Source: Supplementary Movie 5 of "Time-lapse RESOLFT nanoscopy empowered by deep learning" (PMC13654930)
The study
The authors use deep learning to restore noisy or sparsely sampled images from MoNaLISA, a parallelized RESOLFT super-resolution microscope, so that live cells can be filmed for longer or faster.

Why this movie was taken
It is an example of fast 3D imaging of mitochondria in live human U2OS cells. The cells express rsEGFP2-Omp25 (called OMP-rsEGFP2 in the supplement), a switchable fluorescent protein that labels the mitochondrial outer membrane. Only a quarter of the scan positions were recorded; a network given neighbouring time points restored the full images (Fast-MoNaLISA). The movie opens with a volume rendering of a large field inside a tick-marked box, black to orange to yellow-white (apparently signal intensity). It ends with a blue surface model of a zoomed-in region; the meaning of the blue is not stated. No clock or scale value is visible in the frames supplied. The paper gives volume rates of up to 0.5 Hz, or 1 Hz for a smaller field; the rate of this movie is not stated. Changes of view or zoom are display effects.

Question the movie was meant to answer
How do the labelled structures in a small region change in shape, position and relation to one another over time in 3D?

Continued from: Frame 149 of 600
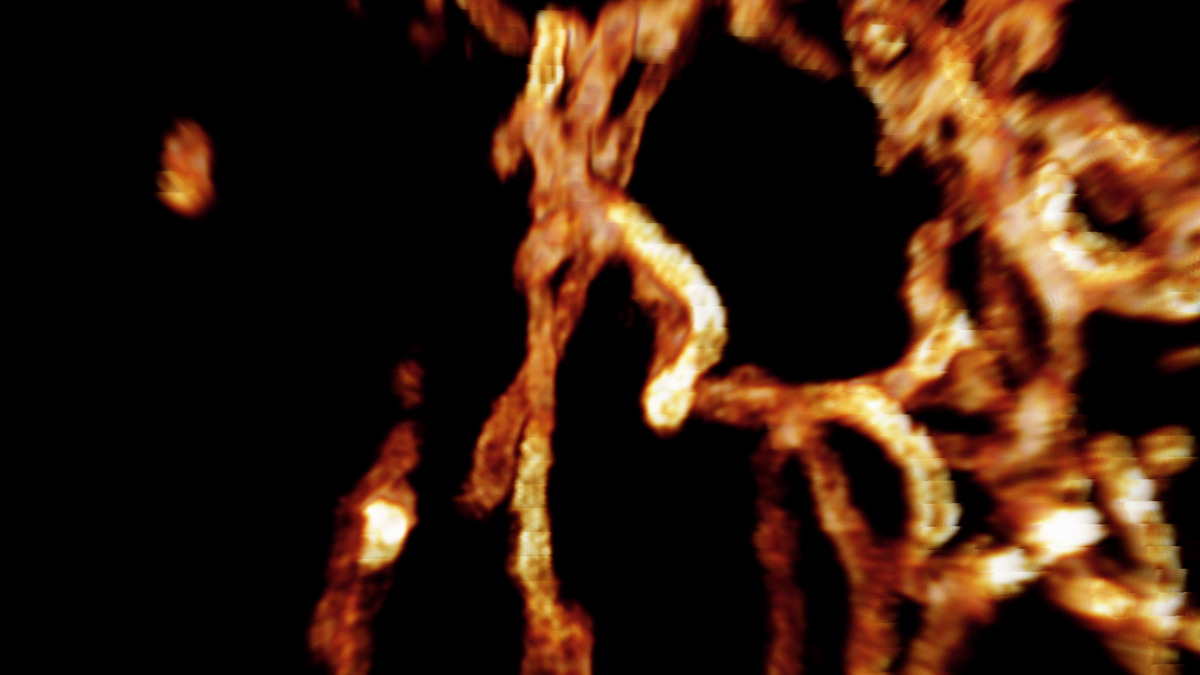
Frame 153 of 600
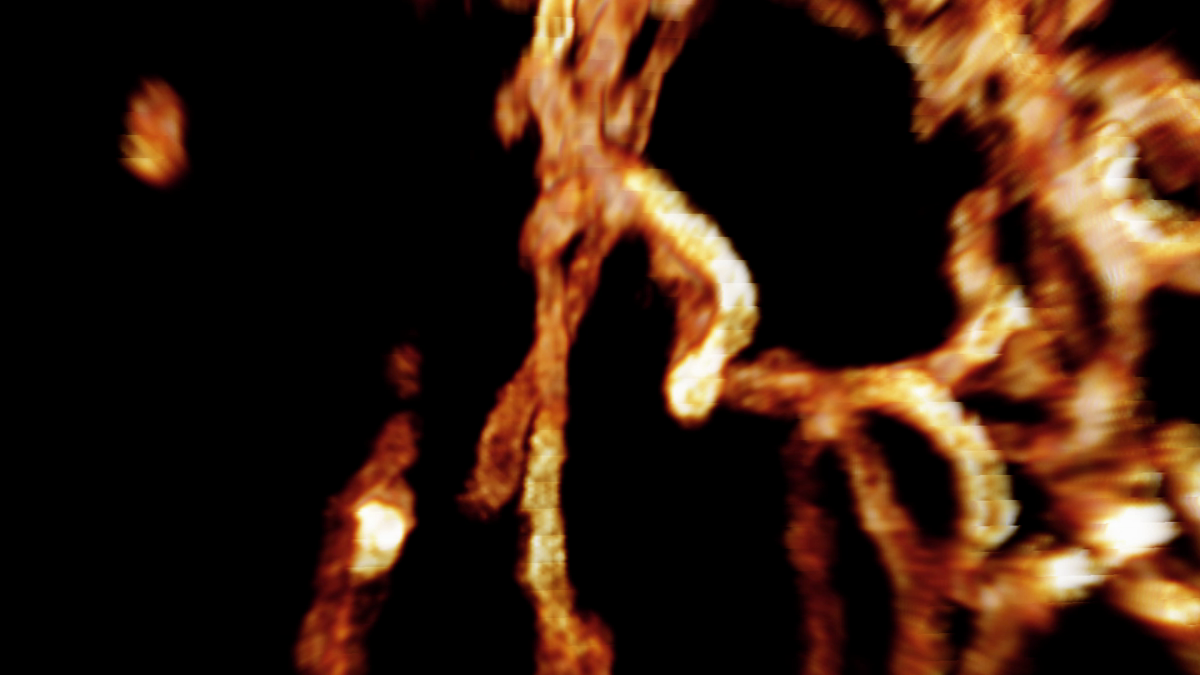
The mitochondria still hold one arrangement: bends, tips and the lone bright patch only enlarge and spread apart together, so this again looks like one time point, with no evidence of transport, fusion or fission.

The closer view does refine the hub beside the large label-free space. The arched mitochondrion's two bright edges run down to a rounded end and appear to close around a dim core, as expected where outer membrane caps a tubule. The arch therefore probably ends beside the fainter limb, so the two need not form a closed mitochondrial loop, though a dimmer continuation in depth is possible.

I also missed another arm at this hub: a short, bright tubule with a patchy dim core leads toward the dense mesh through a narrower, dimmer neck. That neck could be a thin membrane link, two abutting ends or a depth change; its shape alone does not show DRP1 constriction.

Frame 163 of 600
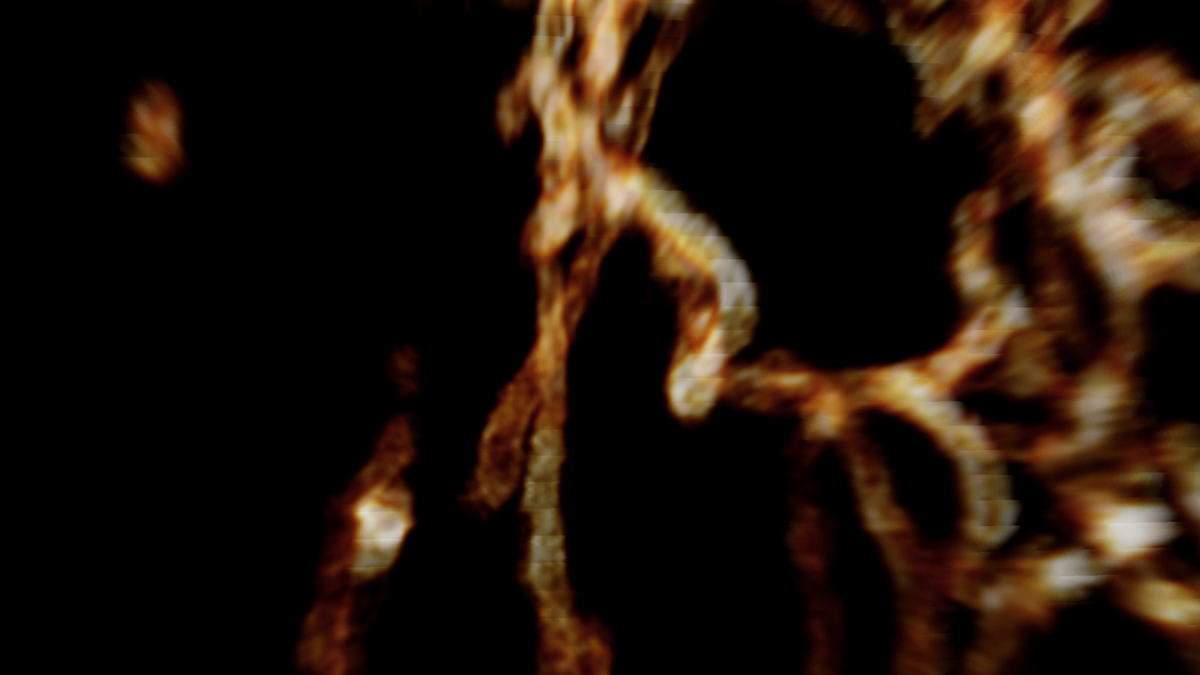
The mitochondria do not change: the bent mitochondrion, the arch, the hub's limbs and the lone body keep both their shapes and positions while their brightness falls smoothly. A few contact zones, such as the bundle where the bent mitochondrion begins, look paler instead of dimmer. Bleaching of rsEGFP2-Omp25 or its loss from the outer membrane would not readily produce that pattern at fixed geometry, so this is most likely a lighting or fade effect in the rendering, not a change in the cell.

With less glare, the bent mitochondrion's tip shows a brighter rim around a duller centre, supporting a rounded, membrane-capped end. A dimmer strand along its inner side also reaches that tip, so this could be a tight fold or two tubules side by side. The step from tip to neighbouring dim tubule is now gentler, so my earlier use of it as evidence against continuity was too strong; the two may touch or be joined.

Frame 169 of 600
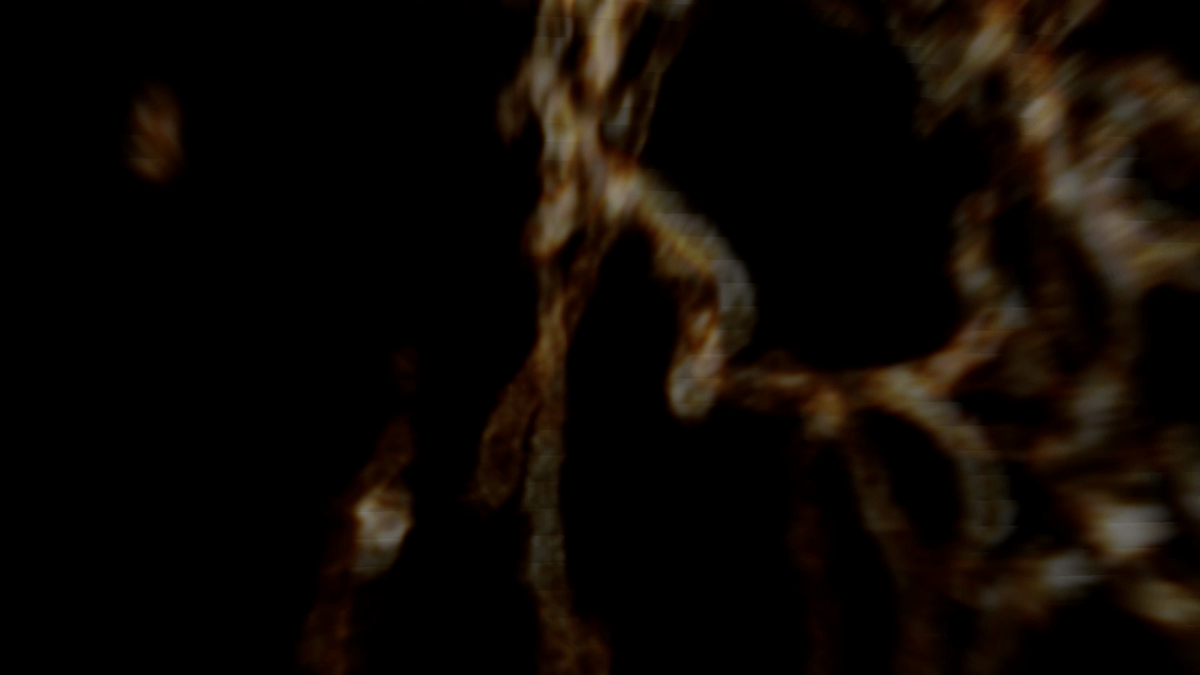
The mitochondria do not visibly change: every bend, tip and contact stays in place while the whole scene darkens together. The faintest parts, such as the small body beyond the tip of the lone mitochondrion and the dim limbs below the hub, sink toward the background first, as expected if all signal is scaled down. This is therefore most likely the display fading out, not bleaching of rsEGFP2-Omp25, loss of outer membrane or fission, and it says nothing about organelle dynamics.

The arm running from the hub toward the dense mesh keeps a small oval dim core within a brighter rim throughout the fade. That supports a hollow outer-membrane envelope there, although two closely spaced tubules could look similar. Whether this arm, the arch and the bent mitochondrion form one connected organelle remains open; seeing them move together or separate over time would be the useful test.

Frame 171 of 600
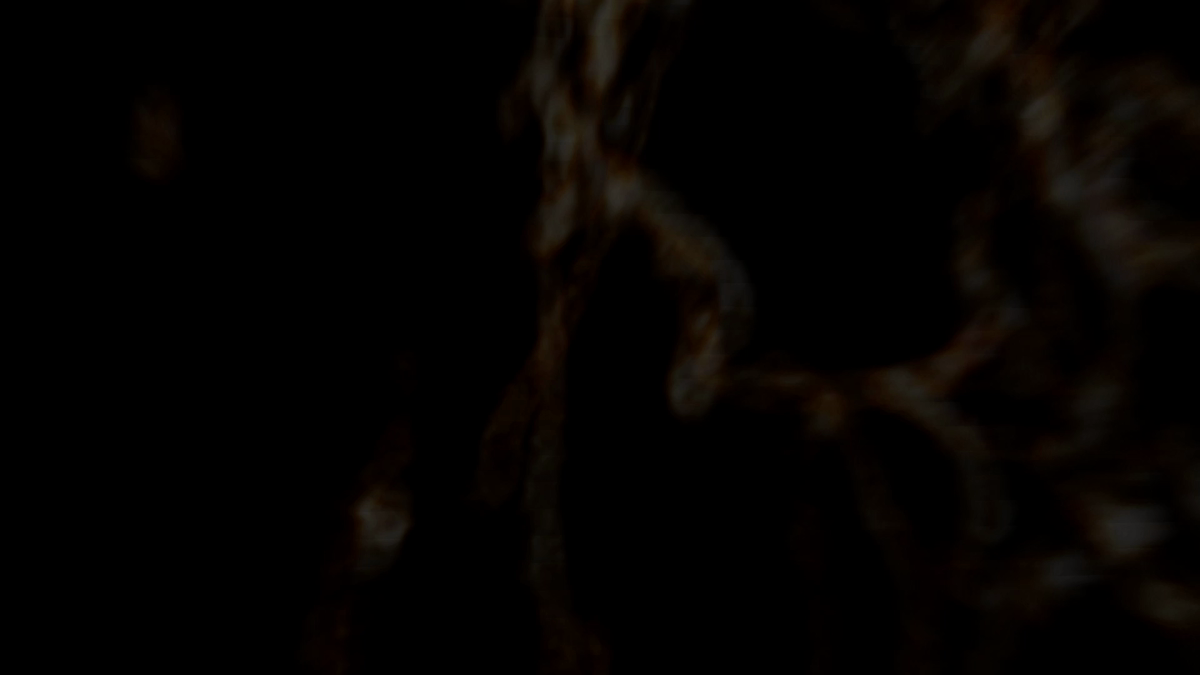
The mitochondria do not visibly change: the bent mitochondrion, the hub and the lone body keep their shapes and contacts while everything darkens together towards black. This continues the display fade, so it is no evidence of rsEGFP2-Omp25 bleaching, membrane loss or organelle dynamics.

One relationship I had not described is still readable when the dim signal is raised. Below the bundle where the bent mitochondrion begins, a long strand gives off, or lies against, a short limb that diverges at a narrow angle and ends blindly in the label-free cytoplasm. The limb seems to have a faint rim around a duller core, fitting a short, membrane-capped tubule. It could be a side branch, which motors can pull from a parent mitochondrion in other cells, or a separate short mitochondrion lying alongside. Whether its base stays attached as the free end moves would help distinguish these.

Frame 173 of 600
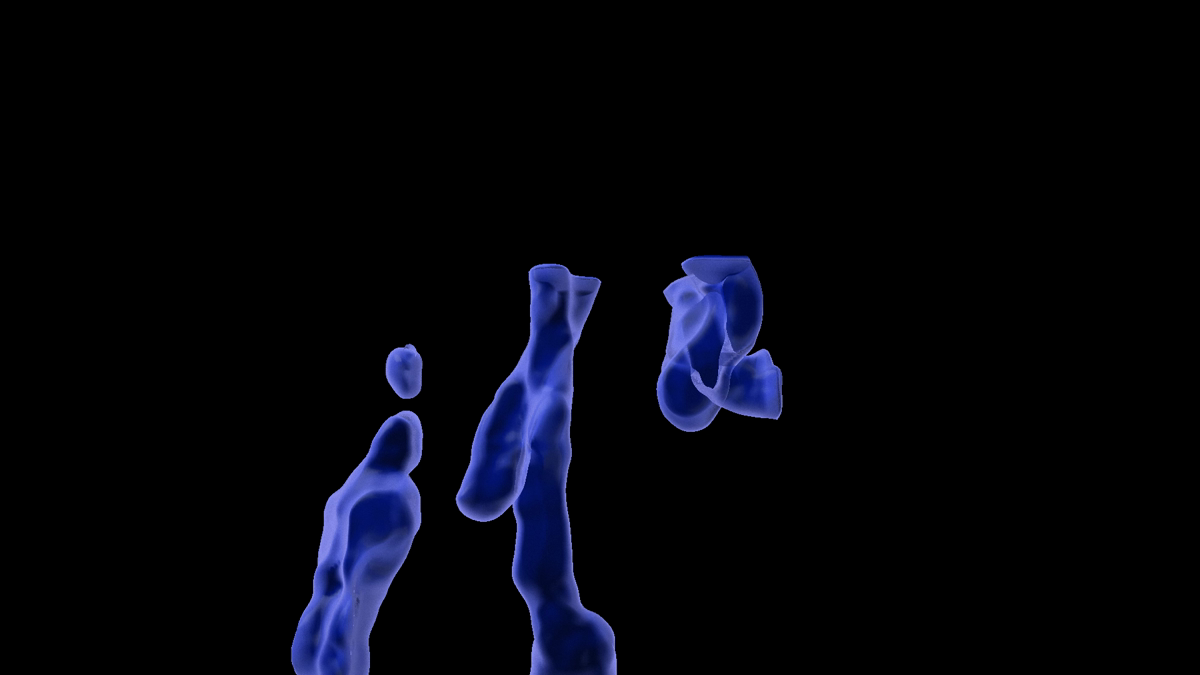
The mitochondria show no movement between the two surface-model views, and the switch from fading signal to a cropped surface is a display change, so the flat ends are crop edges and not fission sites. The arrangement matches the organelles just described, though the time point may differ.

The short limb is a plump tubule with a rounded free end, its surface merging with the long strand at its base. This favours a side branch, but thresholding could also weld two closely apposed outer membranes together. Above it, two tubules converge into the strand, supporting a bundle or fork. The small body beyond the lone mitochondrion is separate here, although a thin, dim membrane link could fall below the surface cutoff. The lone mitochondrion's former bright patch corresponds to a broad shoulder below a narrower tip, suggesting a locally swollen or folded segment, or an attached body. A pointed extension from the neighbouring tubule reaches the bent mitochondrion's tip, consistent with contact, while fusion remains unproven.

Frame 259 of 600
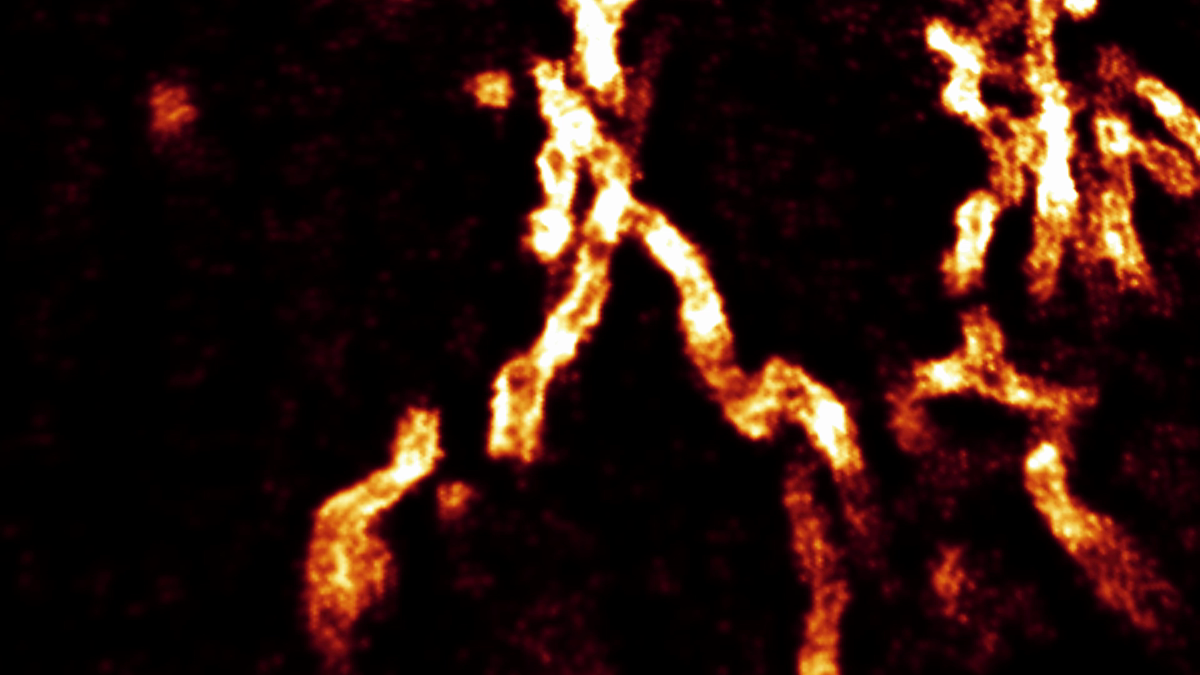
The mitochondria now change shape: the short limb appears to shed a small body from its free end. That end first flares into a foot, then carries a tiny bud while the limb becomes shorter and blunter, and finally a separate body, singled out in the model, lies near the lone mitochondrion. The intensity view shows a matching faint punctum with a dark gap to the limb, so thresholding alone did not create the separation. The authors describe such events as budding-out of mitochondria-derived vesicles, and the bud-then-free-body sequence fits. Peripheral fission could look the same, and without an inner-membrane or matrix marker what the body contains is unknown.

The lone mitochondrion's plump tip draws out into a bent, thinner tubule, probably pulled by motors. Its neighbouring small body joins, parts and touches again, suggesting repeated contact, though a thin link could flicker around the surface cutoff.

The intensity view lacks the long strand and that neighbouring body, probably because it shows a limited depth. The limb remains continuous with the bundle, so my earlier preference for a side branch of the strand is weakened.

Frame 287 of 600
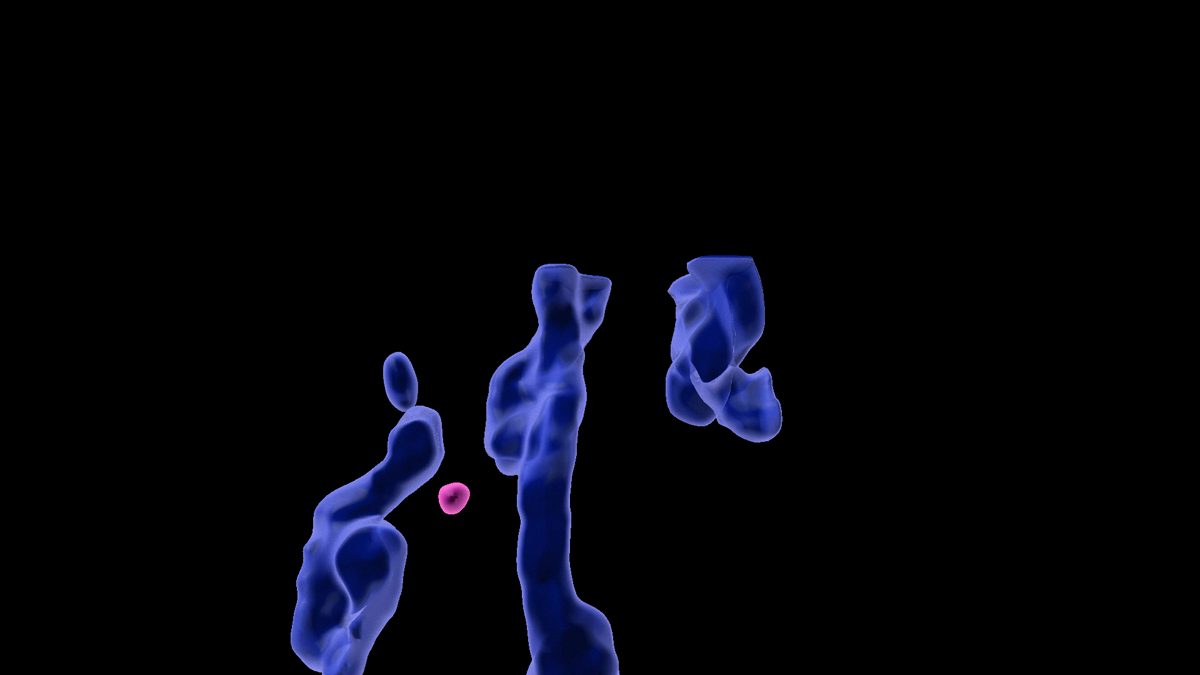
The mitochondria do not visibly change here: every outline in the intensity view stays fixed, and the surface model that follows is the same one shown before it, so all three show one held moment. The stillness therefore says nothing about how long the released body stays put.

The match strengthens the case for a real separation. The highlighted body sits exactly where the faint rsEGFP2-Omp25 punctum lay, with clear space between it and both the shortened limb and the lone mitochondrion. A dim membrane tether remains possible, and the body could still be a fission fragment or an outer-membrane vesicle.

The long strand and the small oval body at the lone mitochondrion's tip reappear in the model, supporting a limited-depth intensity view. The lone mitochondrion's broad part still shows two lobes divided by a crease, suggesting a folded tubule or a second organelle pressed against it more than simple swelling.

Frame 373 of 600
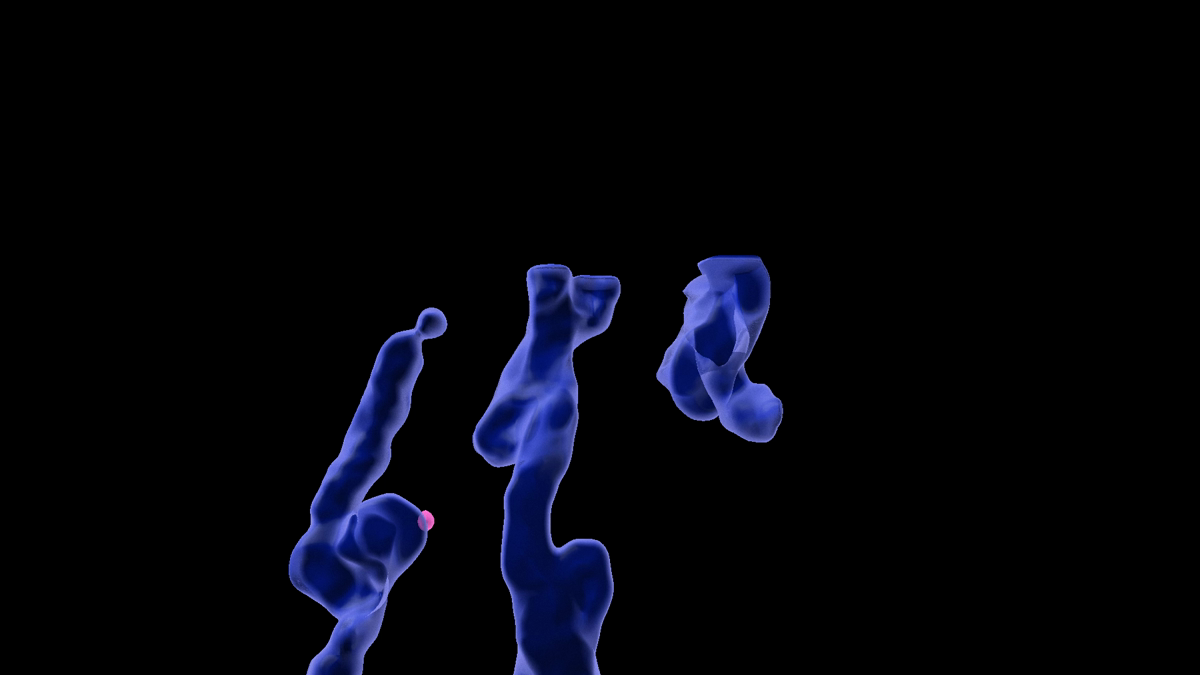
The body shed by the limb appears to join the lone mitochondrion. It vanishes from the gap as a pointed spur forms on that mitochondrion's facing side, less than one body-width from where it lay, and the spur then smooths away, as expected if its membrane were absorbed. This fits the authors' description of a mitochondria-derived vesicle fusing with another mitochondrion, so a small parcel probably passed between organelles. Mitofusin-driven fusion is possible, but docking below the surface resolution or drift out of the volume would look similar.

The lone mitochondrion's bent upper part straightens and lengthens, probably under motor pulling. Its oval companion merges with the tip, which later carries a round bead on a narrow neck, resembling a new bud. The lower part becomes a compact coil above a thin tail, favouring a folded tubule.

The limb first shrinks to a blunt shoulder against the strand and then extends outward again, while its upper base stays joined, supporting a true branch of the bundle; a tilt in depth could add to the apparent shortening. Highlighted bodies later appear near the bent mitochondrion and then against the coil; these distant positions suggest different bodies, so the highlight probably does not track one organelle.

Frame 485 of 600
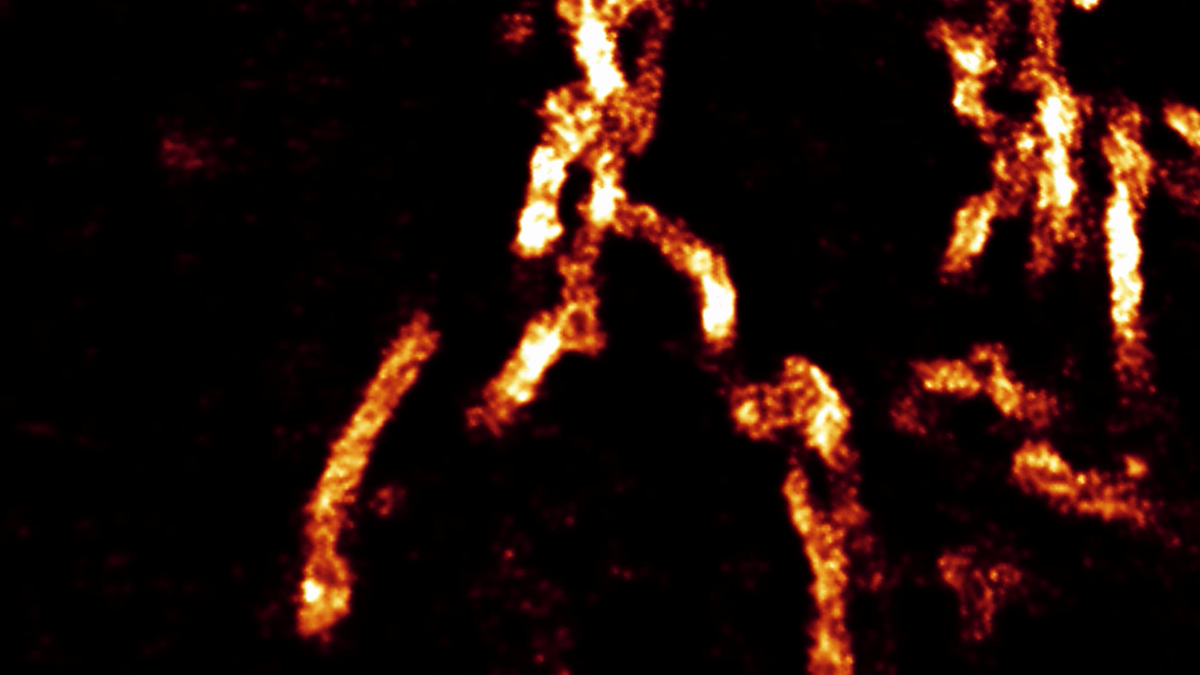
Two small membrane bodies move away from mitochondria here, which suggests outer-membrane parcels are being released locally. One leaves the rim of the lone mitochondrion's coil, crosses into the gap and gets larger; the intensity view shows a faint rsEGFP2-Omp25 punctum at about the same spot, separated from the tubule, so it is unlikely to be only a surface artefact. The other first shows at the bent mitochondrion's flank, where a pointed corner has rounded off, then sits free beside it. It has no clear match in the intensity view, perhaps because of depth, so it is less certain. Vesicle budding or DRP1-type peripheral fission could explain both, as could docked bodies drifting off. The first body's growth may reflect brightness or focus.

The bead on the lone mitochondrion's tip did not detach: its neck widened into a rounded end, so my "new bud" reading was probably wrong. The limb swings further out while still joined to the bundle, and a small opening appears between it and the strand, strengthening the branch reading.

